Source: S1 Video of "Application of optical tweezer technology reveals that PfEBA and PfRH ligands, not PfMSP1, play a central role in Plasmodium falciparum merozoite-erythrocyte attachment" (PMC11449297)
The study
The authors use optical tweezers to move newly released Plasmodium falciparum merozoites and human erythrocytes, and to measure how often and how strongly they attach. They compare wild-type parasites with inhibitor- or antibody-treated and genetically modified ones.

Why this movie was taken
It is an example of the measurements made from one egress (release of merozoites from a schizont) of untreated wild-type strain NF54. Magnetically purified schizonts were mixed with uninfected human erythrocytes at 37°C. Brightfield, one panel, 60x water objective, no fluorescent marker. In the assay a merozoite is placed between two erythrocytes, left about 2-5 s, and one erythrocyte is pulled with an optical trap (not itself a labelled object); here the other is stuck to the glass slide. The caption says the video indicates which events were counted. Videos were recorded at 20 frames/s, and measurements taken within 180 s of egress; the playback speed and any cuts are not stated. No clock or scale bar is visible in the first and last frames; original pixels were 0.0973 µm, but the movie may be rescaled.

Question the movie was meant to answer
What happens to the merozoites and erythrocytes when they are positioned together and pulled, and which trials count as attachments?

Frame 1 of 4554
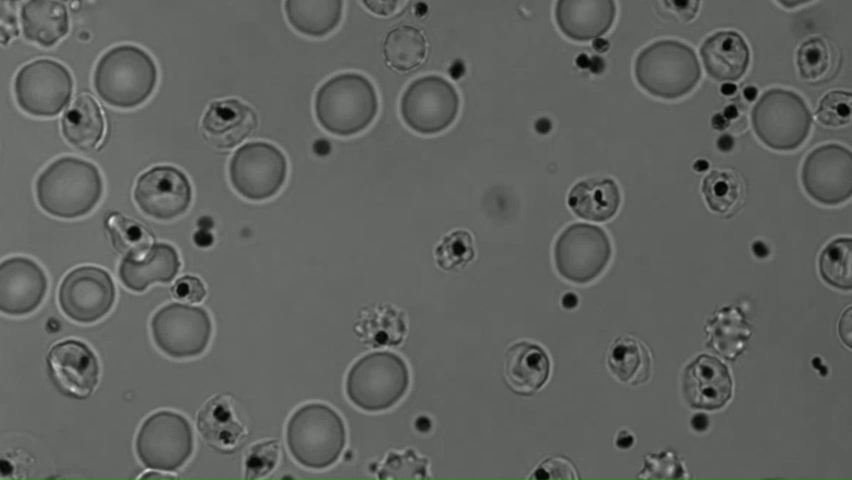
The system is the short stage between two infections. A mature *P. falciparum* schizont bursts and frees roughly 16-30 merozoites, each about 1-2 µm long, which must bind and enter a new erythrocyte before they lose infectivity within minutes. In other work, first contact relies on merozoite surface proteins and on ligands discharged from micronemes and rhoptries (the EBA and Rh families), which grip erythrocyte receptors such as glycophorins. AMA1-RON2 then commits the parasite to a tight junction. The experiment probes the early grip: a merozoite sandwiched between two erythrocytes becomes a bridge, and pulling one cell away tests whether its bonds hold and how far the membrane stretches.

At present the parasites are still enclosed. Smooth, evenly grey erythrocytes with no pigment are the uninfected targets, while the smaller, textured cells holding a compact dark body are late-stage infected cells, their haemozoin packed into one digestive vacuole. Dark pigment bodies lying free between cells are probably leftovers of earlier ruptures, carried through magnetic purification because haemozoin is paramagnetic. The granular, pigmented cell alone in the open space, its contents lumpy as if divided into merozoites, is a plausible candidate for egress, but no fresh burst of merozoites is visible yet.

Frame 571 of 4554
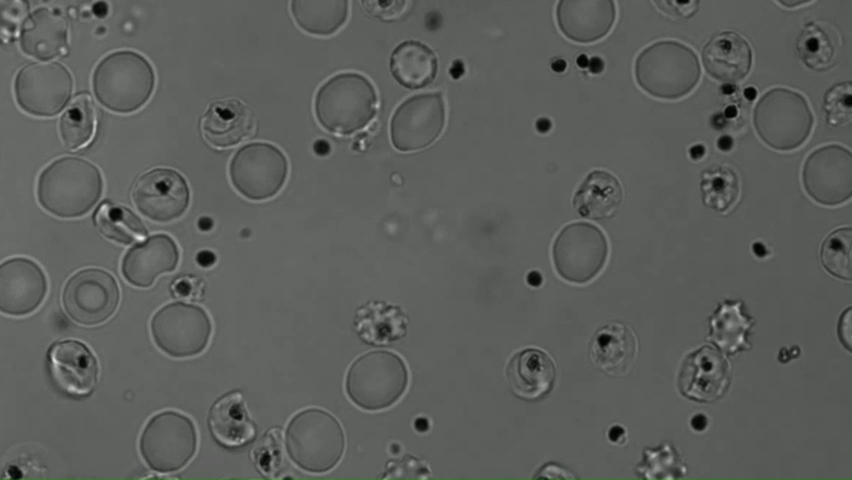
The solitary schizont has ruptured, confirming the earlier suspicion, and its merozoites are now free. It stayed intact, its merozoites increasingly distinct (partly a focus change), then burst abruptly and scattered at least a dozen bright particles around a blurred pigment remnant, the moment labelled "Egress". From other work, a PKG-triggered protease cascade (SUB1, then SERA6) breaks down the vacuole membrane and the erythrocyte's cytoskeleton; the final opening is rapid because the weakened host membrane tears.

Several merozoites then reached the edge of the nearest left-hand erythrocyte, about two cell diameters away. Such directed transfer is probably the trap's work, since merozoites swim poorly in suspension, while others drift out of focus.

The neighbouring erythrocyte has shifted and become teardrop-shaped, showing its elastic membrane under load. No merozoite is visible at its tip, which points away from the parasites, so this is probably trap drag against a spot stuck to the glass, not yet evidence of attachment.

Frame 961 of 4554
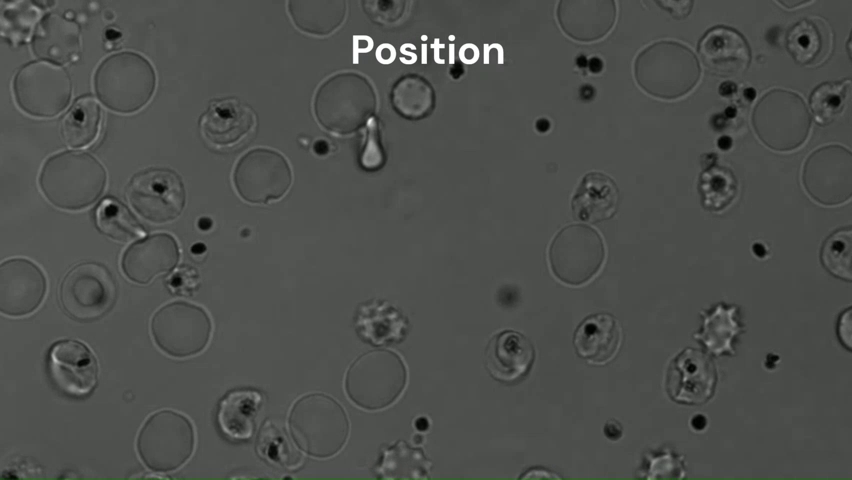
The trapped erythrocyte is now the movable partner in the test. The teardrop cell has come off its tether, which supports the earlier reading of trap drag, and is held edge-on, its biconcave profile seen from the side, as discocytes typically align in a trap. The rounder left-hand erythrocyte stays put, so it is probably the glass-bound partner.

The trapped cell was first brought against the merozoites on that cell's lower edge ("Position"), and its profile folded into an L and then a wedge during a long contact. It was then separated by more than a cell diameter, with no lasting bridge or membrane tether, leaving four or five merozoites loose near the stationary cell and probably one on its own flank. Contact alone therefore did not keep these cells joined, though brief adhesion during the pull can't be excluded. No label scores this separation, so it was either a failed trial or rearrangement.

The cell has now been returned for a second "Position", its narrow end over its partner's rim. A small bright particle, plausibly a merozoite, lies between that narrow end and the rim, so the sandwich may be in place, but attachment remains untested.

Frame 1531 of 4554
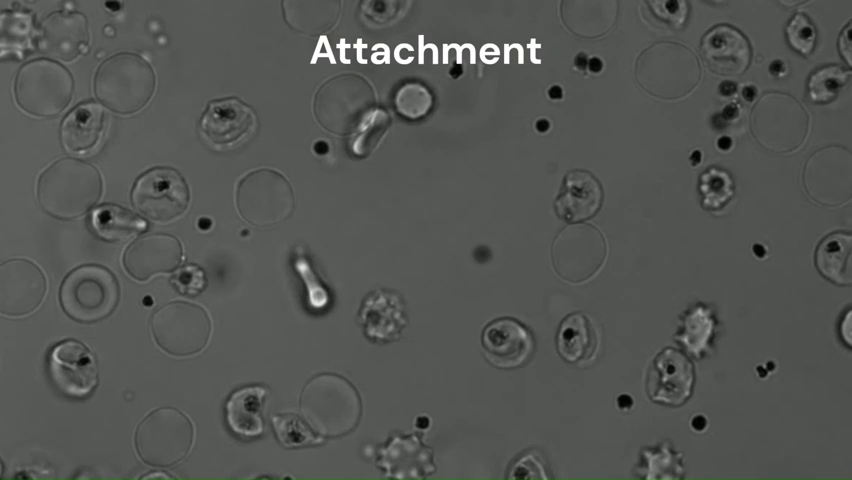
Merozoites have now bridged both erythrocyte pairs, and two bonds have been pulled until they broke. The first erythrocyte was drawn off its stationary partner with a single bead-like merozoite in line between them. It lengthened into a club before the link gave way ("Attachment"), and the merozoite stayed on the partner's rim. The cell was then laid back along that rim in a further "Position", and recently tilted to overlap it.

A second, previously flat erythrocyte was meanwhile lifted edge-on and placed against another flat cell, which carried a small particle on its rim. It first came away unscored, leaving the particle behind. After a second "Position" the pull was resisted: a merozoite sat between the cells, the trapped cell stretched by nearly a third, and its partner was drawn to a point and dragged about a third of a cell diameter. This is the pair scored by the present "Attachment" label.

That bond has just broken. Both membranes sprang back, as the elastic spectrin network should, and the merozoite stayed on the trapped cell's tip, so the weaker grip was on the partner. Early surface or EBA/Rh ligands are the probable link, not entry: no merozoite is visibly internalised.

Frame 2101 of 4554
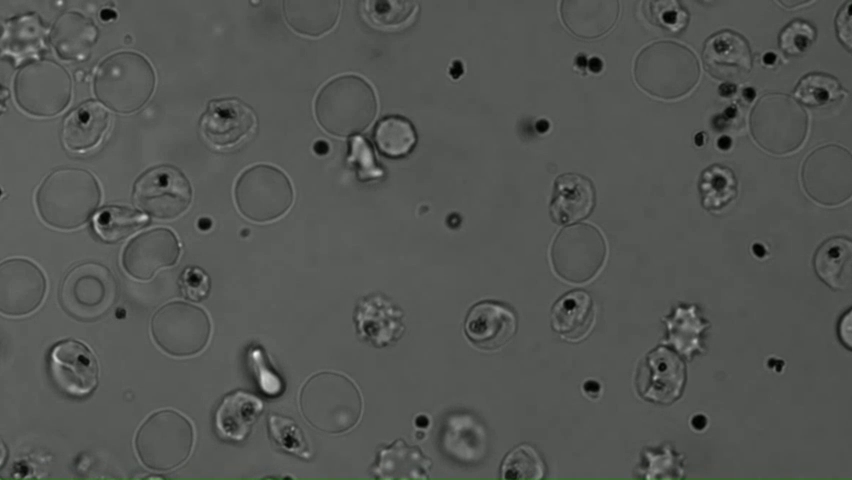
Merozoite-mediated grips prove repeatable but breakable. The first erythrocyte was pulled from its stationary partner again, with a merozoite held between them ("Attachment"), and the link then broke. One merozoite stayed near the trapped cell's tip while another particle floated free in the gap. A bond that parts under the trap's modest pull fits early ligand-receptor contact better than a committed tight junction. The cell was then returned edge-on to the partner's lower rim, beside a small sphered erythrocyte, with a merozoite-sized bead on its flank.

The second erythrocyte, its merozoite still at its tip, was put back against the same flat cell ("Position"), where it relaxed from edge-on to flat, as discocytes do once the trap releases them. A bright merozoite-sized particle sat at their junction and another on its free edge. The pair has since parted abruptly, with no label and neither cell visibly drawn out, and the second cell now lies well below.

Meanwhile the first cell has buckled and folded beside that bead. With the trap apparently elsewhere, merozoite-driven deformation, which in other work accompanies EBA/Rh binding, is plausible, but tilting or contact with the sphered cell could contribute. No entry is visible.

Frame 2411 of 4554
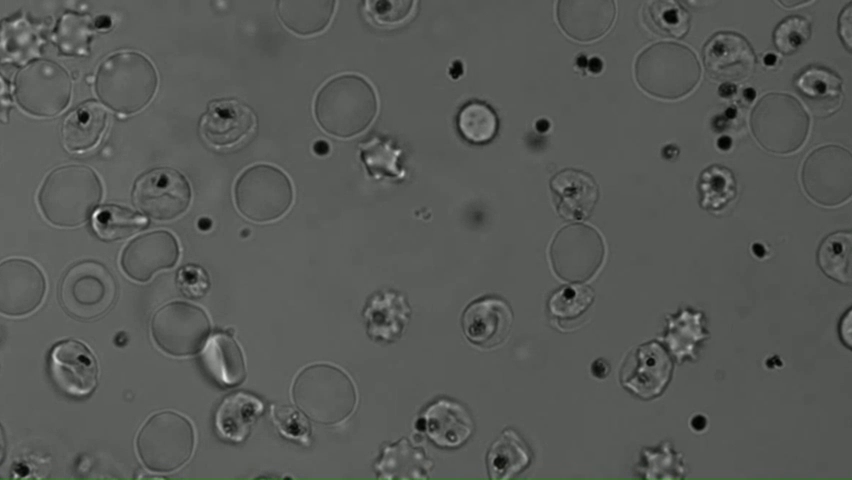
The first erythrocyte has become an echinocyte. Its folded body passed through an angular stage and then put out several sharp spicules, which tilting can't explain. A cell near the upper-left edge, away from the trapped pairs, also turned from lumpy to spiky. In other work, echinocytosis follows vigorous deformation, is prevented by blocking RH5-basigin and still occurs when AMA1-RON2 and entry are blocked [PMC4344246]. A merozoite probably acted on this cell beyond the initial grip, so its separations from its partner don't rule out later steps on its own side. Particles remain nearby, but entry isn't resolved.

The crenating cell also gripped the adjacent sphered erythrocyte. When it was drawn away from its flat partner into a spindle, the sphered cell was dragged after it by about a quarter of its diameter, then sprang back as the spindle shortened. Later the sphered cell moved away, probably trapped, pulling the echinocyte a short distance before they parted. No label scores this contact, so its link, merozoite or otherwise, is unknown.

The second erythrocyte was brought end-on to a flat cell ("Position"). It lost its tapered shape and broadened, yet stays tilted against its neighbour, so the trap has probably released it and adhesion may be holding it. No decisive pull is visible yet.

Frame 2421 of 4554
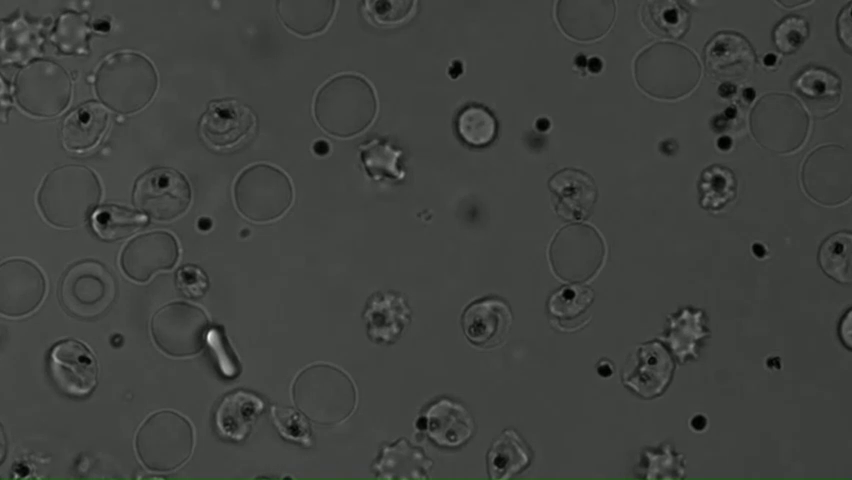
The second erythrocyte has gone from tilted and broad to fully edge-on, its narrow bright dumbbell profile still touching the flat neighbour at its upper end. The trap has probably recaptured it, because a discocyte turns its long axis into the beam. Merozoite-driven deformation would more likely wrap or dent the membrane locally than rotate the whole cell so cleanly. The turn is complete within about eight frames, while loose pigment elsewhere drifts no farther than usual, so this is probably one continuous fast rotation.

A small particle, plausibly a merozoite, lay beside the contact end just before the turn, but it is no longer clearly resolved, perhaps hidden in the cell's dark rim. The tilt therefore was weak evidence for adhesion; the bond remains untested until the cells are pulled apart. The first erythrocyte keeps its spicules with no visible recovery, as expected over so short an interval.

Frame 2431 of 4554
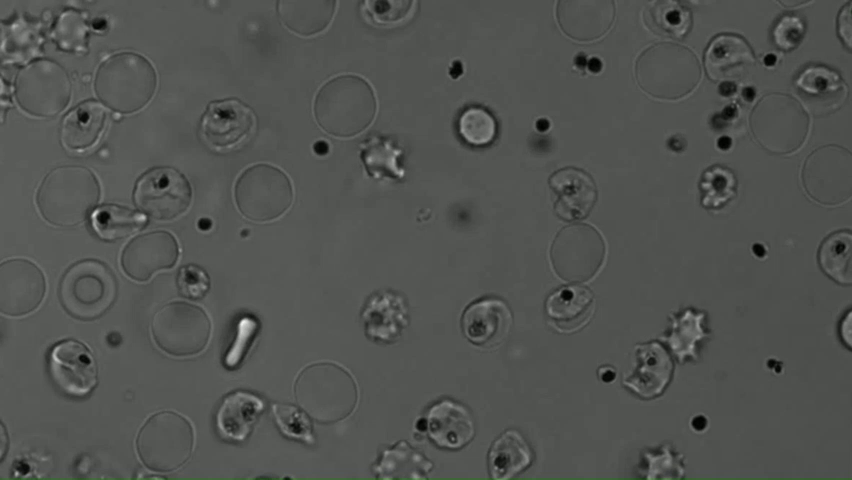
The pull has now come, and the contact between the second erythrocyte and its flat neighbour gave way with no visible resistance. The trapped cell was clear of its partner almost at once, then kept moving away and swung around while staying edge-on, as a discocyte can when only the trap holds it. Its dumbbell profile didn't stretch into a teardrop, no membrane tether followed it, and the flat cell stayed round and in place. A firm merozoite bridge would be expected to draw out one or both membranes before breaking, so any bond here was absent or too weak to deform them.

No merozoite is resolved on either separated surface, and no label scores the event. This may therefore be a failed attachment or simply repositioning without a parasite in the contact. The earlier suggestion that adhesion held this cell tilted now looks unlikely.

The first erythrocyte remains spiculated, with no sign of recovery.

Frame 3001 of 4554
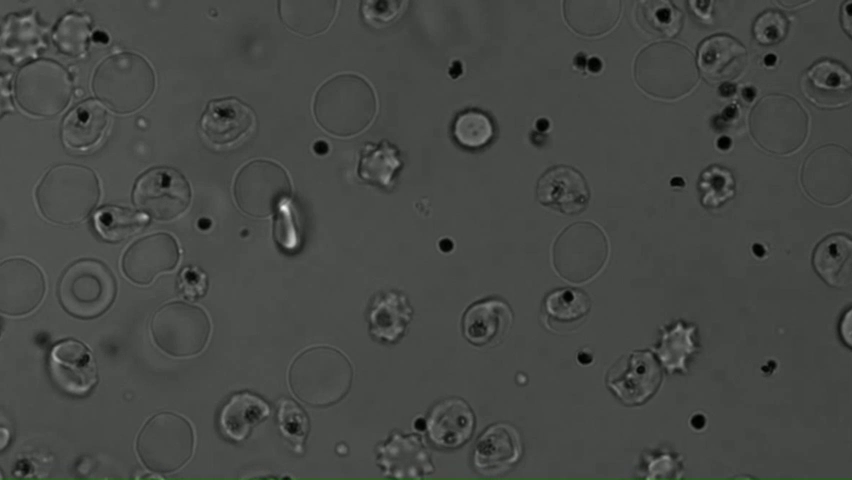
The second erythrocyte is being retested against the flat cell it was bridged to before, near the echinocyte, and one trial there has already ended without attachment. It was carried edge-on to that cell's lower rim ("Position"), then broadened as it tilted toward flat with its upper end over the rim. A dark spot at that end could be a merozoite or a fold. When it was drawn away, it left by more than half a cell diameter without lengthening, its partner stayed round, no tether followed and no label scored it. A merozoite bridge should have stretched one or both cells, as in the scored pull on this same pair, so any bond was absent or weak.

The cell was then brought back for a second "Position", overlapping its partner further and looking sharply pinched, before returning to a partly tilted, edge-on profile. Shifting trap hold on a soft biconcave cell probably explains most of this. This renewed contact has not yet been pulled.

The first erythrocyte remains an echinocyte, but has become more compact, its long spicule shortening into more evenly spaced points. That suggests continuing membrane and cytoskeletal remodelling rather than recovery to a discocyte, although rotation could alter the outline. Entry remains unresolved.

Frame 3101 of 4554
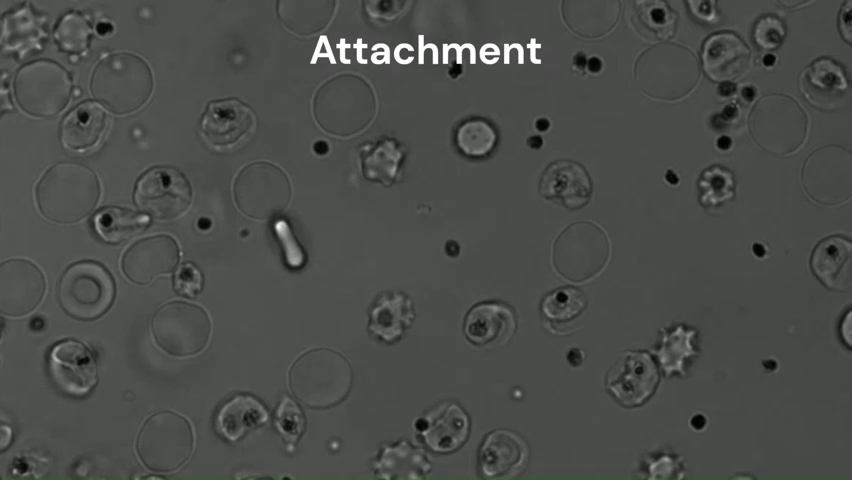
The second erythrocyte is now scored as attached to its flat partner, and the tension on that contact has probably just begun. For most of this interval it tilted slowly and broadened, its upper end overlapping the partner's lower rim. It then turned fully edge-on as a narrow dumbbell and shifted outward, so the overlap shrank to contact, or nearly so, between its tip and the partner's rim. As before, that rotation is best explained by the trap holding a discocyte.

The "Attachment" label implies that a merozoite bridges the two cells, probably through early surface or EBA/Rh ligand binding, but no parasite is resolved at the junction. Neither membrane is visibly drawn out and the partner stays round, so the force so far is small. These frames alone show neither the bond's strength nor its rupture.

The first erythrocyte keeps its compact, spiculated shape, with no sign of recovery.

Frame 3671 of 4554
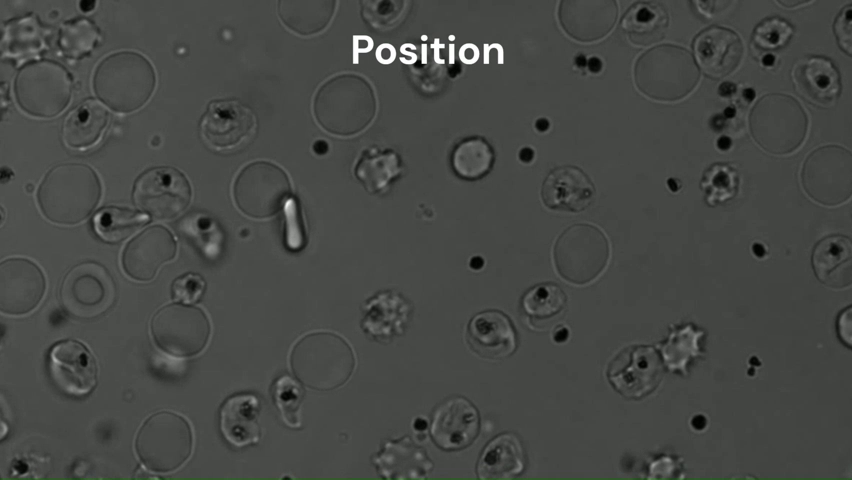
The scored bond was stretched, then broke. As the second erythrocyte was pulled outward, a single bead-like merozoite appeared between its tip and the flat partner. The trapped cell lengthened by about 15%, and the partner's rim was drawn to a point as that cell shifted by about a tenth of its diameter. The link then gave way at the partner. That cell rounded up, the trapped cell recoiled to its resting length, and the merozoite stayed on the trapped cell's tip. This resembles the same pair's earlier attachment, with less stretch, and fits a reversible surface or EBA/Rh grip whose partner side was weaker.

The trapped cell was brought back over its partner's rim ("Position"), where it looked pinched almost in two. It then broadened into a creased, partly tilted disc and drifted slowly toward flat, so the trap had probably released or weakened its hold. The crease faded, so it was probably the biconcave membrane seen obliquely. The cell has now turned edge-on again, overlapping the partner's lower rim for another "Position", whose bond is untested.

The first erythrocyte stays crenated with blunt points and doesn't recover its disc shape, consistent with a lasting change.

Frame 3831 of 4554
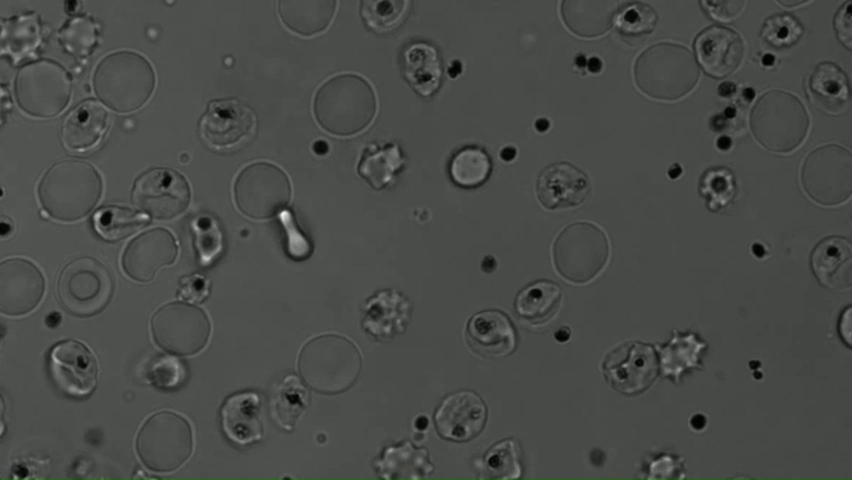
The second erythrocyte has been nudged outward from its flat partner, but this contact shows no clear load. The trapped cell was held almost still, edge-on, with its tip over the partner's lower rim and a faint particle, plausibly a merozoite, beside its flank. Late in the interval it swung obliquely. Its symmetric dumbbell became club-shaped, with a narrow neck still touching the rim and a swollen far end, probably where the trap grips.

The cell is no longer than it was before the swing, whereas in the two scored pulls on this pair it lengthened by about 15% and nearly a third while the partner was drawn out. Here the partner stays round and in place. Tilting or bending of a soft biconcave disc in the trap explains the taper better than stretching against a bond, although a weak grip by early surface or EBA/Rh ligands could hold the narrow end. The contact hasn't visibly broken, and no label scores it.

The echinocyte remains crenated.

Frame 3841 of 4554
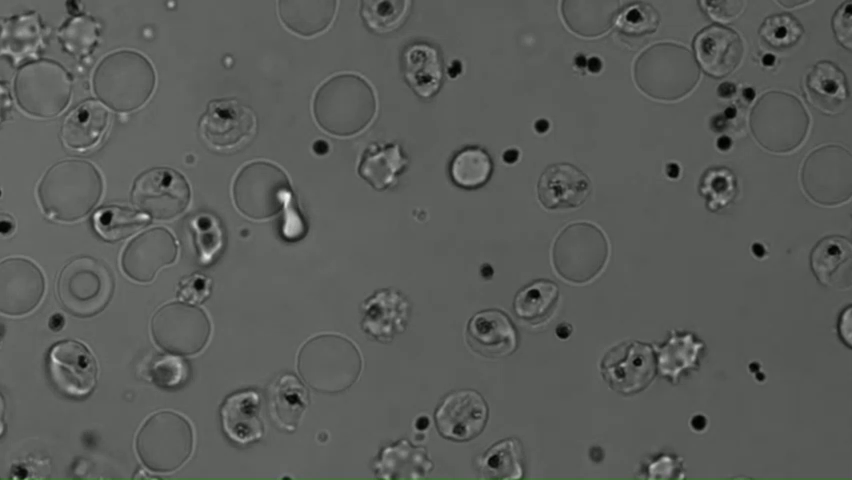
The second erythrocyte is back over its partner's rim, so the outward nudge ended without a visible break in contact. Its narrow end now lies well inside the partner's outline, while its swollen end has swung in beneath it. Loose pigment moves only slightly farther than usual across this step, so at most a few frames are missing and the return was probably the trap steering the cell inward.

The cell remains club-shaped, and its neck has sharpened where it crosses the rim. Tension should ease as the ends approach, so a pinch that deepens now isn't caused by stretching. The soft biconcave membrane is probably bent or twisted over the partner's edge, with overlap exaggerating the pinch. A merozoite denting the membrane could contribute, but none is clearly resolved. The partner stays round, and no label scores the contact. Bond strength remains open, and the echinocyte hasn't recovered.

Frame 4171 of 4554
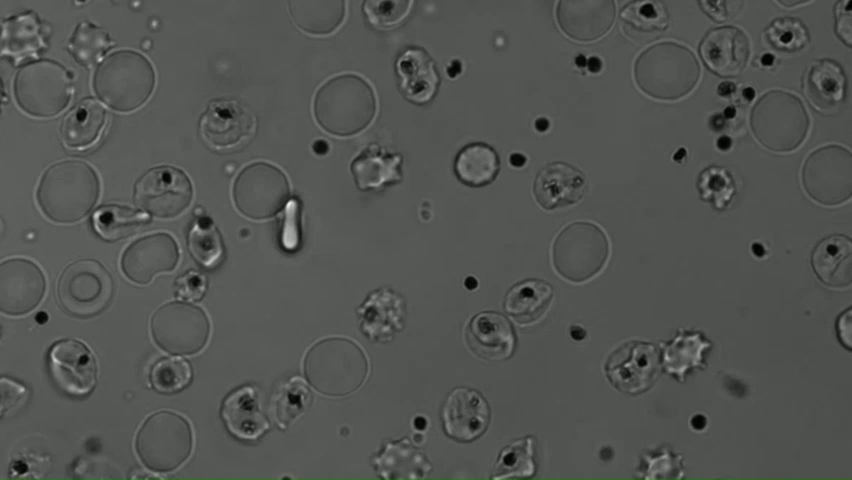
The second erythrocyte has sprung back from its club shape to a smooth, symmetric dumbbell, so the earlier pinch was a reversible bend or twist of its elastic membrane and not a lasting indentation. It recovered early in the interval and then stayed edge-on, as a discocyte held by the trap does, before tilting partly toward flat and turning edge-on again.

A small bright particle became visible between its flank and the partner's rim, a plausible merozoite sandwiched at the side of the trapped cell, not at its tip as in the scored pulls. The trapped cell swung obliquely and shifted slightly outward while its flank stayed close to that point, then returned upright with its upper end at the rim. Pivoting about a small contact fits a bond that allows rotation, probably held by early surface or EBA/Rh ligands, but trap steering could produce the same motion. Neither membrane is clearly stretched, and no label scores the contact, so its strength remains untested.

The echinocyte is still crenated, with no recovery to a disc.

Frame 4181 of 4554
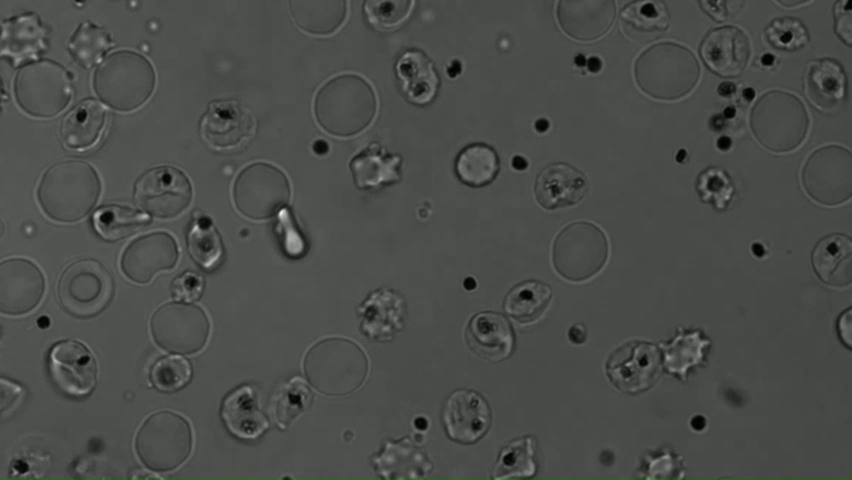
The second erythrocyte is club-shaped again, but it probably isn't being stretched. Its upper end has narrowed at the partner's rim and its far end has swollen and swung outward, yet the cell is no longer than when it was a symmetric dumbbell. A bond pulled hard against the trap should lengthen it, as the scored pulls did, so this taper better fits a soft biconcave disc twisted or tilted about its contact. The change takes only a few frames, as fast trap steering could produce, and loose pigment drifts continuously through it.

The small particle remains on the trapped cell's flank but now lies just outside the partner's rim, so it seems to follow the trapped cell. If it is a merozoite, it may grip that cell alone, which weakens the earlier suggestion that it holds the pair. The partner stays round, no label scores this contact, and the echinocyte is unchanged.

